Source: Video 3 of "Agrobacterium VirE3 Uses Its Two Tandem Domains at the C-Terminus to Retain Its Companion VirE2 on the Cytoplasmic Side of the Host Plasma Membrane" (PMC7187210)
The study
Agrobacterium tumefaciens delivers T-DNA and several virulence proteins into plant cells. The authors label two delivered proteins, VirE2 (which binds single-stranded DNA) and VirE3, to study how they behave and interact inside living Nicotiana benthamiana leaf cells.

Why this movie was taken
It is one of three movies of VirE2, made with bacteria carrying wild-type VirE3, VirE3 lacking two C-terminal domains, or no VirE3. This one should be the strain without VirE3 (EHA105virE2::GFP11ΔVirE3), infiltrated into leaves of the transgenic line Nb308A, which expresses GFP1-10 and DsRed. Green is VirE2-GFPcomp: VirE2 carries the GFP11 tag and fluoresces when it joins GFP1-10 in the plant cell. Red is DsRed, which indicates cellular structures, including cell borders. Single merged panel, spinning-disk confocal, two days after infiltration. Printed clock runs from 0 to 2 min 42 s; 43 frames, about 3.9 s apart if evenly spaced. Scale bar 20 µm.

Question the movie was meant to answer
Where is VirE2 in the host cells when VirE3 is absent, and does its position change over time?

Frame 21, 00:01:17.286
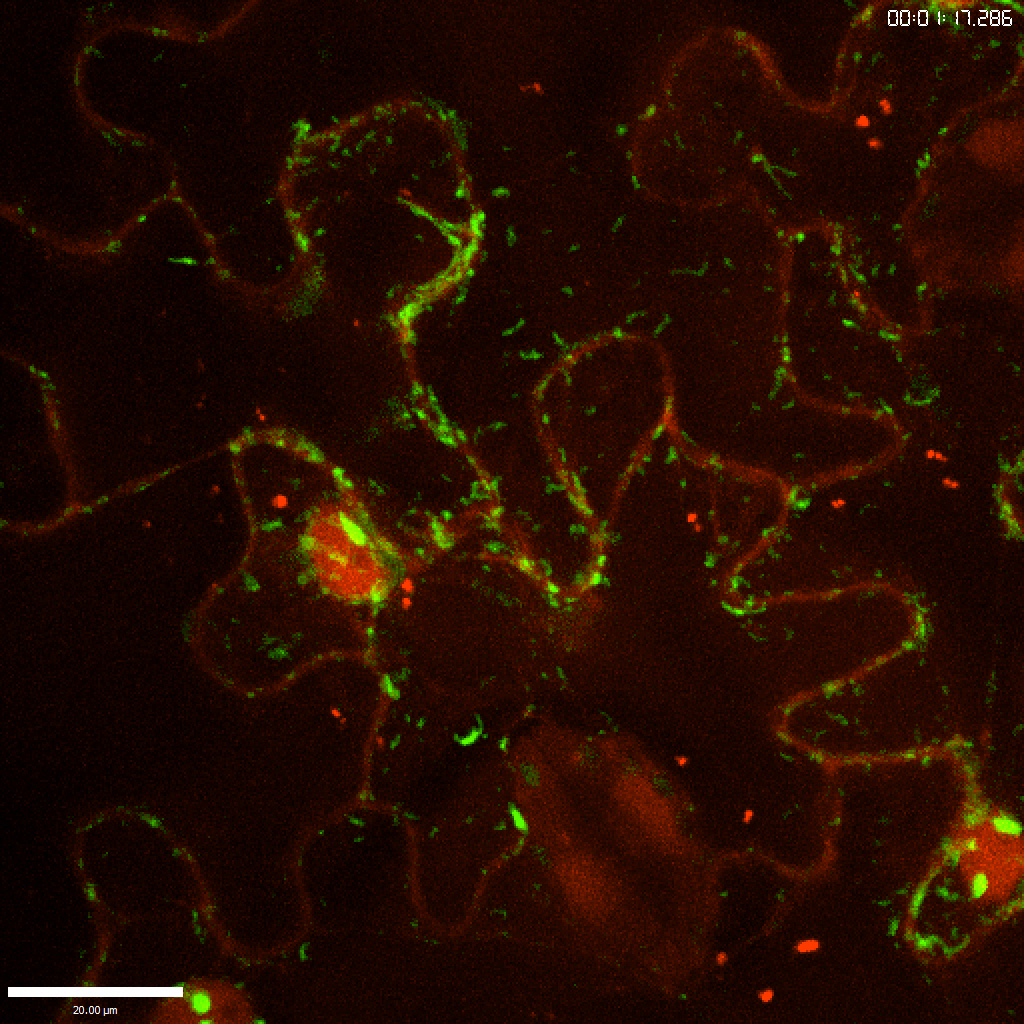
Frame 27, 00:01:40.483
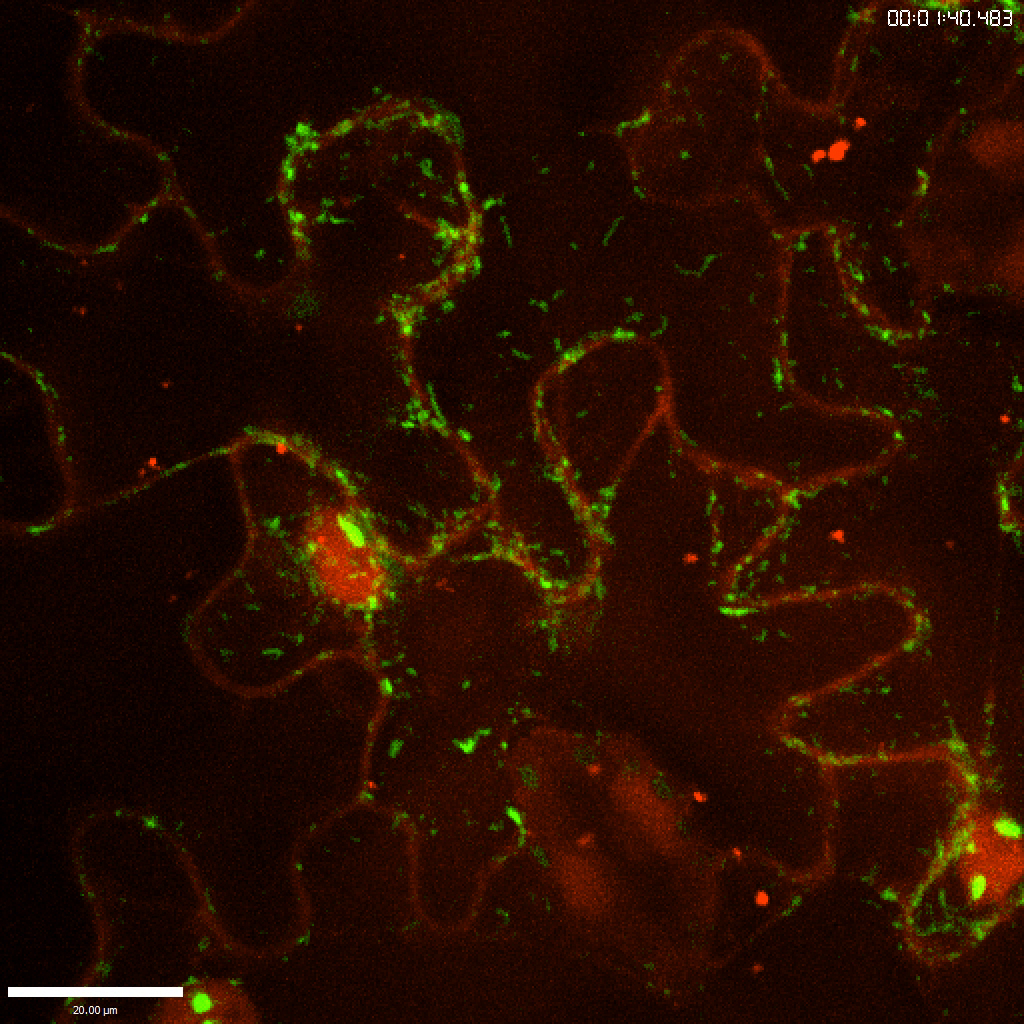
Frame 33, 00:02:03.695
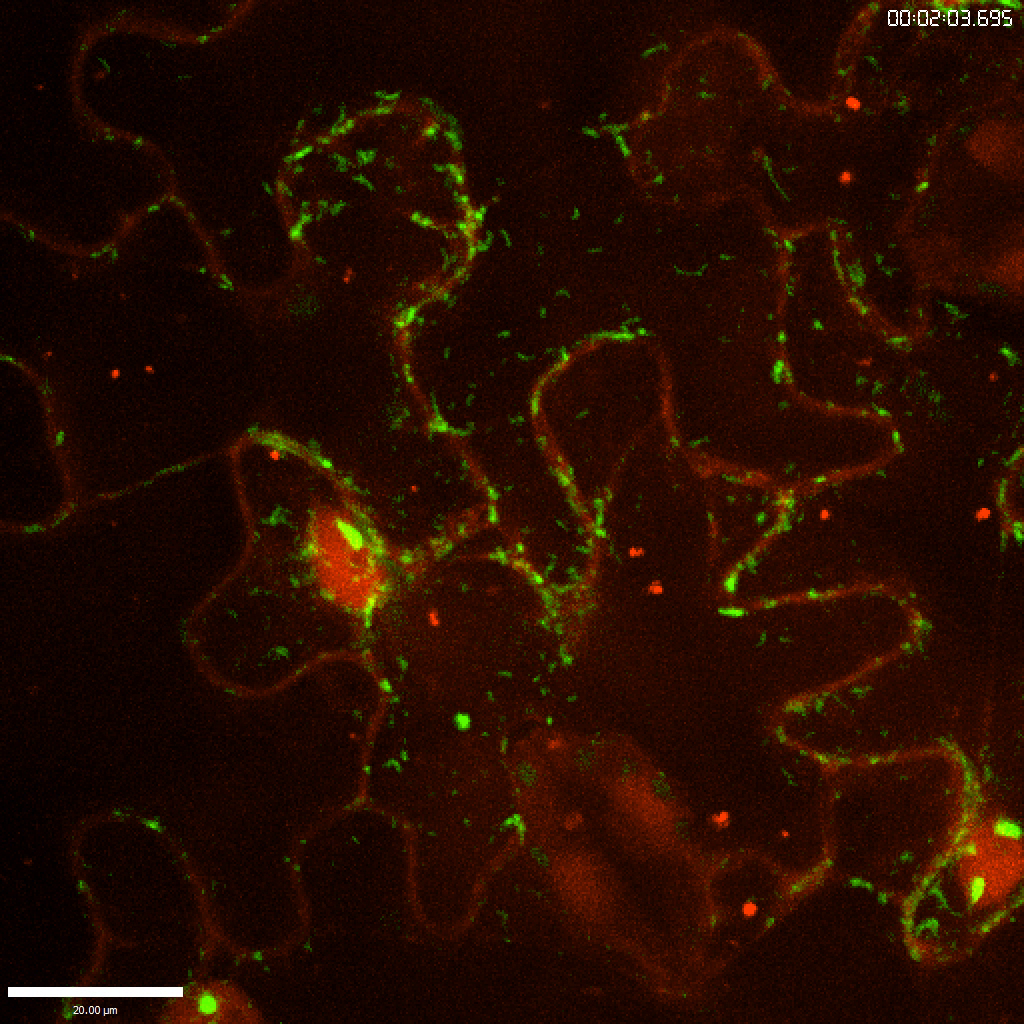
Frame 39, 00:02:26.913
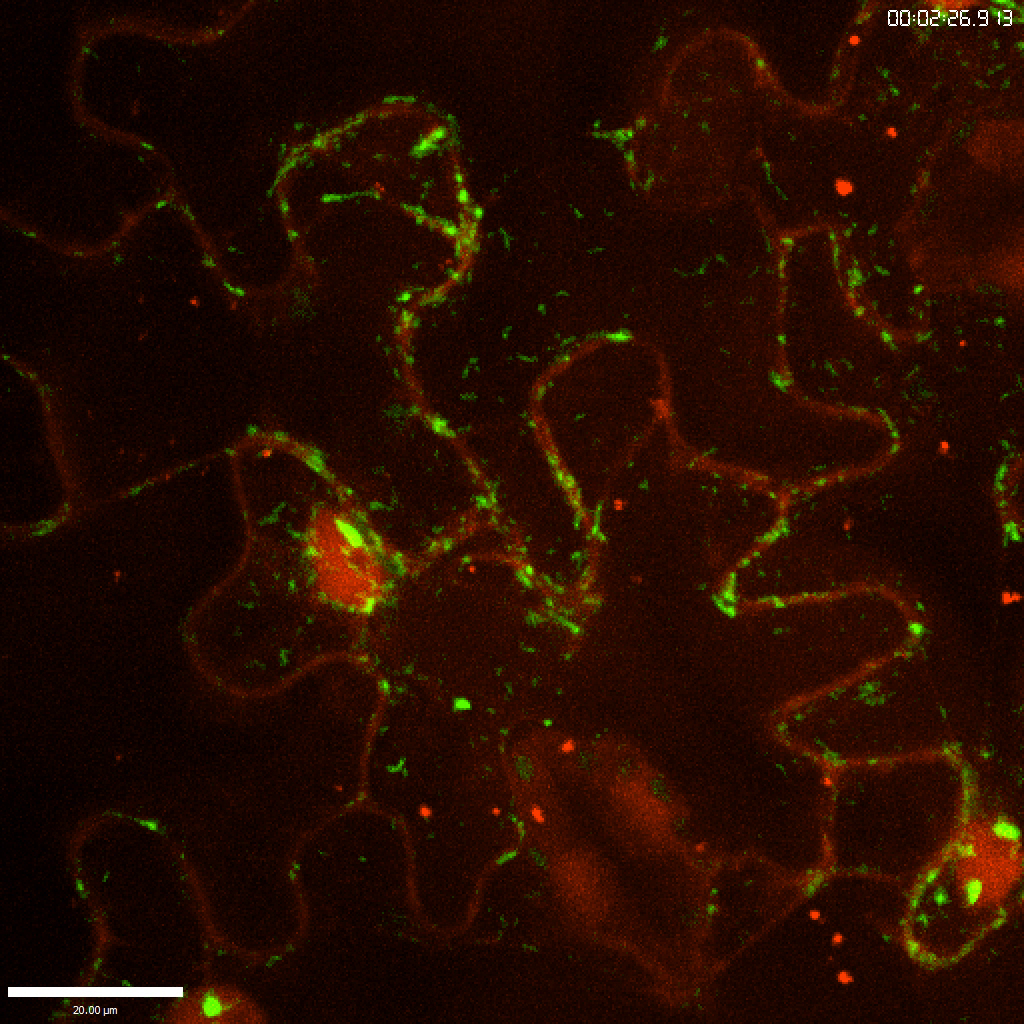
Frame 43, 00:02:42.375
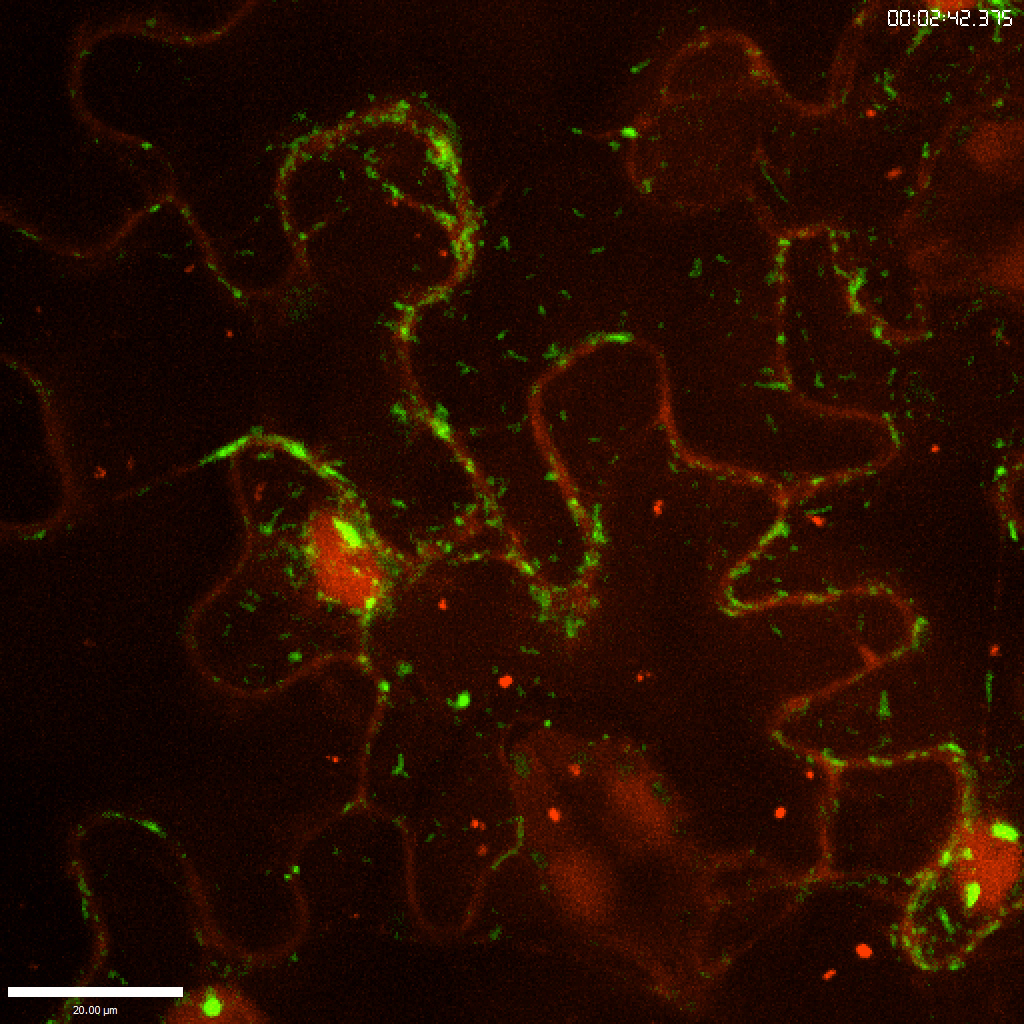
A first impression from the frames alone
VirE2 arriving at a lobe tip is captured as a bar that stays for almost a minute. Seen: before about frame 26 the lobe apex carries only scattered VirE2 dots. By frames 28-31 they consolidate into a bright bar along the border, roughly 5 µm long. The bar keeps its place to the last frame while dots on the flanks keep rearranging, and it shortens by about half toward the end. The notes do not describe it. Inference: even without VirE3, some site at the cell edge can immobilise streaming VirE2, for example a cortical microtubule band, an ER-plasma membrane contact site or a local stall in flow. If edge retention normally depends on VirE3, this would be VirE3-independent capture. The gradual shortening suggests loss from the ends, though bleaching or focus drift could also shorten it.

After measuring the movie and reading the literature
A bacterial protein patch parks without its anchor
In one movie of plant cells receiving the Agrobacterium protein VirE2 without its membrane anchor VirE3, one small VirE2 patch at a cell edge is seen in the same place for most of the recording and grows into a bar that stays for the last minute, although the paper reports essentially no VirE2 parked at the edge.

What cannot be tested comes first: these files hold no photobleaching, z-stack or marker for actin, ER, microtubules or plasma membrane. The cause of what follows is open, and the main finding is 1 bar in 1 movie.

Agrobacterium sends VirE2 into plant cells, and VirE3 is thought to hold it at the cell edge. The paper concludes that without VirE3, VirE2 cannot stay stably there.

The reported bar is real. It lies on the border at one lobe apex from about frame 27 to the end, 2-4.7 µm long at one threshold, and is the largest of 7 lasting objects in the border mask. Its timing was misread: a spot of about 0.7-1 µm is there from frame 4, lit in every frame but one. Signal then rises 3.3-fold while the field loses about a quarter of its green. The late shortening is partly compaction, as the core brightens while the ends retract. Measured drift and focus do not explain it.

Several measurements weaken the idea of a single parked seed. Frames 4 and 20 share only 16 of 140 lit pixels. A rod nearby that had been still for 28 frames reaches the bar's end at frames 30-34, but the bar does not brighten then and faint signal returns near the rod's old place. So accumulation is seen; capture is not.

The lobe tip is not special. Another bar, at (608,740), builds up, holds and then breaks up. In Movie 2 two objects persist or park, one beside a hazy patch that may be a plastid. Neither other movie shows a growing lobe-tip bar. In Movie 1, with normal VirE3, stationary puncta are the rule: persistent signal is 0.59 of instantaneous signal, against 0.16 and 0.13 in Movies 2 and 3. The paper's contrast stands on that measure, though border overlap over 60 s exceeds its shift null in all three movies, by 0.24, 0.10 and 0.16.

The paper's test for border signal is no movement over one minute and contact with the border. Half the bar's pixels, 135 of 276, would pass my version over 58 s, yet Fig. 4C shows no visible signal for this strain. One field cannot overturn 20.

My best explanation is a local cortical stall with local accumulation (0.55). Motion along ER and actin is already proposed for VirE2, so stops are unsurprising. I found no report of such residual deposits, but earlier key papers could not be read.

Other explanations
1. VirE2 self-aggregation without a cortical site (0.15). For: growth, compaction; the paper's introduction says VirE2 forms filaments. Against: does not explain fixed position.

2. Continuous turnover of passing dots at a narrow place (0.15). For: early frame pairs share few pixels, texture changes, frame 37 dip. Against: frames 27 and 43 share 98 of 177 pixels; fixed right edge at x about 633-636.

3. A specific capture site, ER-plasma membrane contact or microtubule band (0.08). For: same place over most of the movie. Against: no marker; parked objects lie elsewhere too, so no lobe-tip preference is shown.

4. Strand seen end-on, focus or display artefact (0.05). Against: steady red sharpness and small drift. Needs a z-stack.

5. Wrong strain match or residual VirE3 (0.02). Not testable from pixels; persistent fraction differs from Movie 1 (0.13 against 0.59).

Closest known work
Nearest paper opened: PMC7187210, the source. Same strain and movie; reports loss of stable border VirE2 without VirE3. Left as new: one residual parked and growing deposit in this strain.
PMC5824935 (opened): VirE2 moves along the ER, driven by myosin XI-K and actin, possibly drifting with it. Same moving VirE2; nothing on stopped or cortical VirE2.
PMC8213393 (opened by word search): summarises cytoplasmic VirE2 filaments; no dwell times in the passages returned.
PMC3937733, PMC5389803, PMC2253637 (abstract openings only): translocation, labelling, DNA compaction.
PMC13680970 (abstract opening only): anchoring organelles to cortical microtubules reduces their movement.
Not readable: PMC5358350, PMC5362186. Li et al. 2018 Cell Reports was not found in the searches and may contain an earlier statement.

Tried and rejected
- First crops showed the lobe's base; corrected in checks.
- Whole-frame registration suggested 4-6 px jumps; regional registration gave at most 0.3 px at the tested pairs.
- 'Bar appears at frame 28': rejected, spot present from frame 4.
- 'Shortening by loss from the ends': only partly; the core brightens.
- 'Lobe tips are special': not supported.
- 'Growth by capture of the nearby rod': withdrawn as shown; signal does not rise on contact.
- Not run: a null that shifts signal along the border rather than across the image, and other thresholds for the persistence counts. Streaming along borders may explain part of the 60-s excess.

